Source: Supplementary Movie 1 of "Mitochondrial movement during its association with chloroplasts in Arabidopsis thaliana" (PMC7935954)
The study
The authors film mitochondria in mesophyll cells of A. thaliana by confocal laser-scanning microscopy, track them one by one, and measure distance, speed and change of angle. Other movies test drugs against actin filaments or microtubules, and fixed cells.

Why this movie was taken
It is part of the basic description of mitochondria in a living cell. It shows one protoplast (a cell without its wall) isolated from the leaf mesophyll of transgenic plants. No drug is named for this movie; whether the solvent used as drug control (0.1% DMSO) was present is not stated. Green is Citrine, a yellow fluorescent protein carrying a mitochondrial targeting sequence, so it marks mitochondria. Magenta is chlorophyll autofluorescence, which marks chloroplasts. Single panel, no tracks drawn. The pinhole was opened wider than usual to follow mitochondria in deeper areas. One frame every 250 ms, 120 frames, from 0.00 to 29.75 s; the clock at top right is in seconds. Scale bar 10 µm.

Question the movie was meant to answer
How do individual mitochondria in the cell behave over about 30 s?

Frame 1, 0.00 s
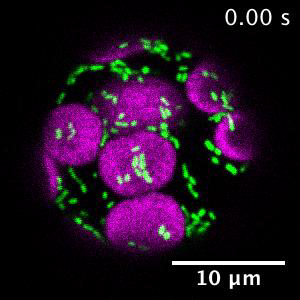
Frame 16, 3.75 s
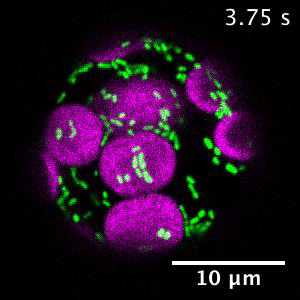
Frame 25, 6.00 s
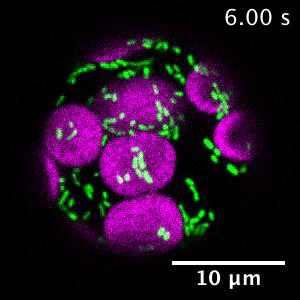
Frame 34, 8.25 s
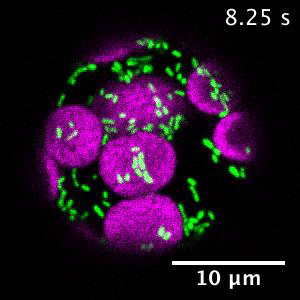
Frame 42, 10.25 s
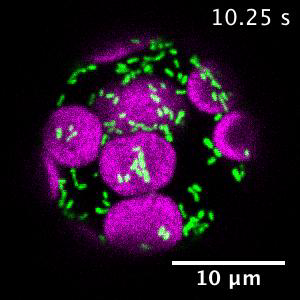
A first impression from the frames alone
Mitochondria overlying particular chloroplasts stay there for the whole film while others in the same cell travel. Seen: the group over the central chloroplast and the few bodies over the left chloroplast keep their places for 29.75 s and only jiggle or rearrange slightly. Mitochondria over the upper chloroplast leave and are replaced. Inference: chloroplast association may slow or tether mitochondria, and the degree may differ between chloroplasts. Wedging between chloroplast and plasma membrane, or a local lack of active actin, would look the same. Established: mitochondria and chloroplasts exchange metabolites, for example in photorespiration, so a long-lived association could matter functionally.

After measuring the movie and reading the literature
Mitochondria resting on some chloroplasts while others travel
In one plant cell, most mitochondria lying over two chloroplasts only jiggled for 30 seconds while many others travelled; the source paper already reports this as chloroplast-associated wiggling, and some mitochondria away from chloroplasts rested just as well.

Untested first: whether these mitochondria touch the chloroplast, and what holds them, cannot be tested in one optical plane with an opened pinhole and no actin marker. The difference between chloroplasts was tested and is not statistically secured.

Mitochondria in a leaf mesophyll cell either travel or stay and jiggle. The first reader saw that those over the central and left chloroplasts of this protoplast stay for the whole film. The pixels agree. There is no drift and no repeated frame. Of 11 mitochondria present there at the start, 8 stay within 1.5 µm to the end; over the upper, upper-right and right chloroplasts 4 of 12 do (Fisher p = 0.10). Mitochondrial area overlaps itself by 0.53 and 0.39 after 25 s on the central and left chloroplasts, against 0.24 on the upper one. Median movement in 5 s is 0.11 and 0.09 µm there, 0.42 µm in the top cytoplasm and 0.07 µm in a fixed cell. The central cluster slowly re-packs.

Several results blunt the contrast. The upper chloroplast keeps 3 of its 6. Away from chloroplasts 19 of 64 also stay, including 3 of 3 beside the right chloroplast; all chloroplasts together keep 14 of 26 (p = 0.052). Mask overlap at 25 s does not differ between inside chloroplast outlines and well away (0.23, 0.24). In the one oryzalin cell 4 of 18 stay on chloroplasts and 3 of 42 elsewhere, but the pooled 5 s movement is larger on chloroplasts (0.38 against 0.30 µm). In the one cytochalasin cell nearly everything is still everywhere. One elongated mitochondrion slides onto the right chloroplast and then stays, a single event.

The best reading is two motility states, with rest common but not exclusive at chloroplasts. A tether, wedging in thin cytoplasm and a local lack of actin tracks all remain possible.

The source paper makes this its subject. Its text cites this movie for wiggling on chloroplasts, Supplementary Movie 10 is described as a crop of it showing that, Fig. 4a shows what looks like this cell as the DMSO control with tracks, Figs. 7 and 8 sort movement by association, and the Discussion proposes tethering. What is left is a comparison of single chloroplasts, for which 23 mitochondria in one cell are too few. Electron microscopy has shown heterogeneous, light-dependent proximity of the two organelles. The finding is real, already reported by its authors, and of low further interest.

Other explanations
1. Wedging of mitochondria between chloroplast and plasma membrane, in thin cytoplasm off the actin strands (about 30% as main cause). For: quiet groups lie over the middle of sharp chloroplasts; some rim mitochondria rest too. Against: an elongated mitochondrion slid onto the right chloroplast at about 16-20 s and stayed to the end (1 event), so entry is possible; the paper's co-isolation and co-movement data. Needs z-stacks; untested.
2. Local actin layout (about 20%). For: with cytochalasin travel is absent; routes repeat along the top and right side. Against or neutral: no actin marker here; in DMSO cells the paper counts 146 of 268 mitochondria on chloroplasts with actin filaments. Untested.
3. Depth illusion at the upper chloroplast: its mitochondria may pass in front or behind. Its outline is blurred and its mean red slightly lower (141 v 155-161). This weakens any claim that chloroplasts differ. Untested.
4. Sampling: 3-8 start bodies per chloroplast, p about 0.10. Not excluded for the chloroplast-to-chloroplast difference.
5. Imaging artefact (drift, repeated frames, bleaching): excluded.

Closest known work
PMC7935954 (source, opened): nearest; what appears to be the same cell, same behaviour, same association hypothesis. Left as new: only a comparison between individual chloroplasts, which is not statistically secured here.
PMC9802074 (opened in part): 3D electron microscopy of Arabidopsis mesophyll; mitochondria in a binary complex with chloroplasts 55.1% in dark, 68.0% in light, heterogeneous. Same proximity, but static, no dwell time.
PMC13012880 (opened in part): mitochondria and peroxisomes slower in mesophyll than epidermis; passages read do not sort by chloroplast.
PMC13042555 (opened in part): high light lowers mitochondrial motility in a chloroplast-dependent way in epidermis; other tissue and time scale.
PMC9632854 (search listing only): peroxisome-chloroplast interaction method.
The source cites earlier work on motility loss under weak blue light; not opened.

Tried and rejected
Drift, splices, bleaching as cause: rejected. Chlorophyll overlap as sufficient predictor of rest: not upheld by mask overlap, weak in tracks, borderline in stay counts (14 of 26 v 19 of 64, p = 0.052). Automatic outlines merged touching chloroplasts (main, and two in the oryzalin movie), so hand-placed ellipses were used for per-chloroplast values; the outline in the oryzalin cell that scored 0.73 / 0.43 covers two chloroplasts and is replaced by a check (0.53 / 0.21 and 0.38 / 0.00). The 'off' overlap printed for oryzalin in a check includes the clock and scale bar and is discarded. Movie 11 segmentation failed and is not used. Linking in crowds breaks the tracks of fast movers, which underestimates their displacement. The method does detect motion: large displacements in upper and right regions, 0.07-0.08 µm in fixed and cytochalasin cells.

